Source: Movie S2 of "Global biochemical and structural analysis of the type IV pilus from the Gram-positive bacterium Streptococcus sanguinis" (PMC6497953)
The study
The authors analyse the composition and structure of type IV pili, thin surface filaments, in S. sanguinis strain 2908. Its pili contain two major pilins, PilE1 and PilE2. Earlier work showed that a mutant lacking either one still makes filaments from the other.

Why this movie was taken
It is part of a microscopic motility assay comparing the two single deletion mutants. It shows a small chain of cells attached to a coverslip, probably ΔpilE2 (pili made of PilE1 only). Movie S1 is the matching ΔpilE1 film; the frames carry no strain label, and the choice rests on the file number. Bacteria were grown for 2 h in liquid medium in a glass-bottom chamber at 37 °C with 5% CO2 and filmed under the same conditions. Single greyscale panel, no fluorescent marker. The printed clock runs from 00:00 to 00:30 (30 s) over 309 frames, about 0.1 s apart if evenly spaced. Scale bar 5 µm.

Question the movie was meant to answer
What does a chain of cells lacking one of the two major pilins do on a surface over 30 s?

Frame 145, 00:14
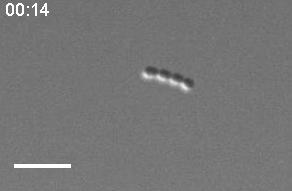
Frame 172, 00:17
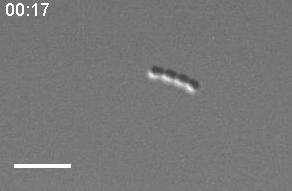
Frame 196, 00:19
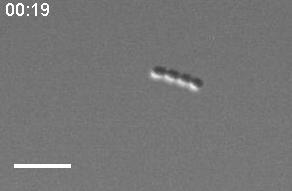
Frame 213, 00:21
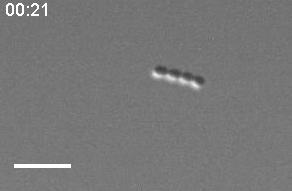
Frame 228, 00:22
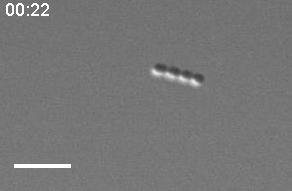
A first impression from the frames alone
Advance dies away slowly over several seconds, then restarts abruptly just after the held rear slips. Seen: mean lengthwise speed falls in stages from about 0.3 µm/s before 00:14 to roughly 0.2, then 0.1, then almost zero by 00:22-00:24, with a backward slip of about 0.1 µm at 00:22. The front then swings about a nearly still rear. Next the trailing cell slips sideways by nearly 0.2 µm within about 0.3 s (frames 244-247), and travel resumes with about 0.2 µm gained in the next 0.3 s or so. Inference: a simple tug-of-war between teams of pili should switch abruptly. A gradual decay followed by sudden release looks more like a tether at the rear being stretched until the forward pull is balanced, then letting go. Pili retracting in the rear cells, an unretracted rear filament or wall adhesion could all form that tether. An alternative is gradual loss of forward filaments followed by one new grip. This is a single episode.

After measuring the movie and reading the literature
Bacterial chain stalls, swings, then moves on
In one episode, a crawling chain of four bacteria slows almost to a halt, swings its front sideways while the rear stays in line, and speeds up just after the rear shifts sideways, but across two films only 15 of 31 such rear shifts were followed by faster travel, so the shift is not shown to cause the restart.

Streptococcus sanguinis crawls when thin surface filaments, type IV pili, grip the glass and are pulled in. Chains pull from many points, so speed reflects which pili hold. No pili are visible here, so every cause below is untested, and a ΔpilT or labelled-pilus film was not available.

Seen, once, in one chain: travel at roughly 0.2-0.36 µm/s falls to about 0.1 µm/s after 15 s and to nothing or slightly backward by 22-23 s. The front then swings sideways. In frames 244-247 the rear slips 0.18 µm sideways and in the next 0.3 s the chain gains 0.17 µm. A second tracker agrees, though it puts some gain inside the slip, and the background does not drift.

Not established: that the decay is smooth (a single step fits about as well), or that the rear is held. It drifts 0.5 µm sideways with the front during most of the slow-down. In the last 1.4 s it is unusually still sideways but slides 0.15 µm lengthwise. Some advance returns before the slip.

A rear tether should make rear slips mark restarts. They do not: 15 of 31 slips in two films are followed by faster travel (4 of 10 here, 11 of 21 in the other). In its favour, slow-downs fall more slowly than they recover in 11 of 14 cases at the finest smoothing (p=0.008), but only 6 of 10, 3 of 8 and 2 of 3 at coarser ones.

In this event the order points instead to changing forward grips: travel turns oblique, then the front swings 0.25 µm, and the rear follows in the same direction. I give this 40%, because my own reading also fails as a general rule: front slips are followed by faster travel in 9 of 15 cases over 1 s and 7 of 18 over 0.5 s, and front motion does not lead rear motion. Chance fluctuation (25%) and a brief rear hold (20%) remain open.

Fig. 8B, the one figure of this assay, plots this path and pooled speeds; the supplement pages hold legends only. The inset paths match this film to ΔpilE1 and the other to ΔpilE2 (2 of 2, by eye), reversing the strain in the background. The nearest opened paper models stalls between opposed pili and jumps on release in Pseudomonas; kinked and crabwise chain motion is known in S. sanguinis. What is left is one ordinary-looking episode of a known kind.

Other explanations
1. Ordinary fluctuating twitching, one striking sequence picked by eye: about 25%. For: neither rear nor front slips predict speed-up at three thresholds and three windows. Against: the stall is far above noise, and this slip has the largest speed gain of the 10 scored here (+0.25 µm/s).
2. Brief rear hold only in the final pause (frames 230-244), ended by the slip: about 20%. For: rear sideways range among the lowest 3%; fast advance follows at once. Against: the rear still slides 0.15 µm lengthwise in that time; 15 of 31 slips overall.
3. Rear tether stretched through the whole slow decay, then let go (first reader): about 10%. For: 0.09 µm backward slip; short-lived slow-downs fall more slowly than they recover in 11 of 14 cases over the two films at the finest smoothing (p=0.008, not corrected for trying four smoothings); mild positive acceleration skew in this film at 0.3, 0.5 and 2 s, not 1 s. Against: that count becomes 6 of 10, 3 of 8 and 2 of 3 at coarser smoothing; the rear drifts 0.5 µm sideways during the decay (a long tether would still allow this); restart begins before the slip; rear slips do not predict restarts. Constant chain length is uninformative because the cells are stiff.
4. Drift, timing or tracking artefact: below 2%.

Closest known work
Nearest: PMC5385500 (passages read). Model of P. aeruginosa pili in which opposed pili under tension stall a cell and release of one gives a quick jump; same: stall, jump, turning. Differs: single rods, no slow decay described in the passages read. Left as new: only that one S. sanguinis chain shows a stall, front swing and restart in that order.
PMC4263163 (passages read): slingshots about 20 times faster than pulls. Here the restart (0.56 µm/s) is about twice usual speed, so not a classic slingshot.
PMC4832360 (passages read): same organism and assay; wild-type train-like motion with "sometimes marked kinks", pilK mutant crabwise with reversals. No stall timing in passages read.
PMC4264779 (passages read): cites retraction speed falling to a stall as load grows; single pilus.
PMC4731782 (passages read): cites stick-slip in M. xanthus; the cited study was not opened.

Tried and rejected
Stage drift and repeated frames. First fit caught the scale bar and was discarded. First fit of the other film lost the tilted chain; refitted with spacing held. Straightening as a tension sign: bow and speed unrelated (r=-0.08, p=0.57). Rear and front slips as triggers, at 0.10, 0.15, 0.20 µm and 0.3, 0.5, 1 s: none below p=0.09; the 0.09 values (rear, this film, 0.15 µm, 0.5 s; front, this film, 0.10 µm, 1 s) lean towards a link. Front motion leading rear motion: not found. Limits: few events, so a weak link could be missed; the slip test does pick up the episode itself (+0.25 µm/s), but no separate positive control was run.

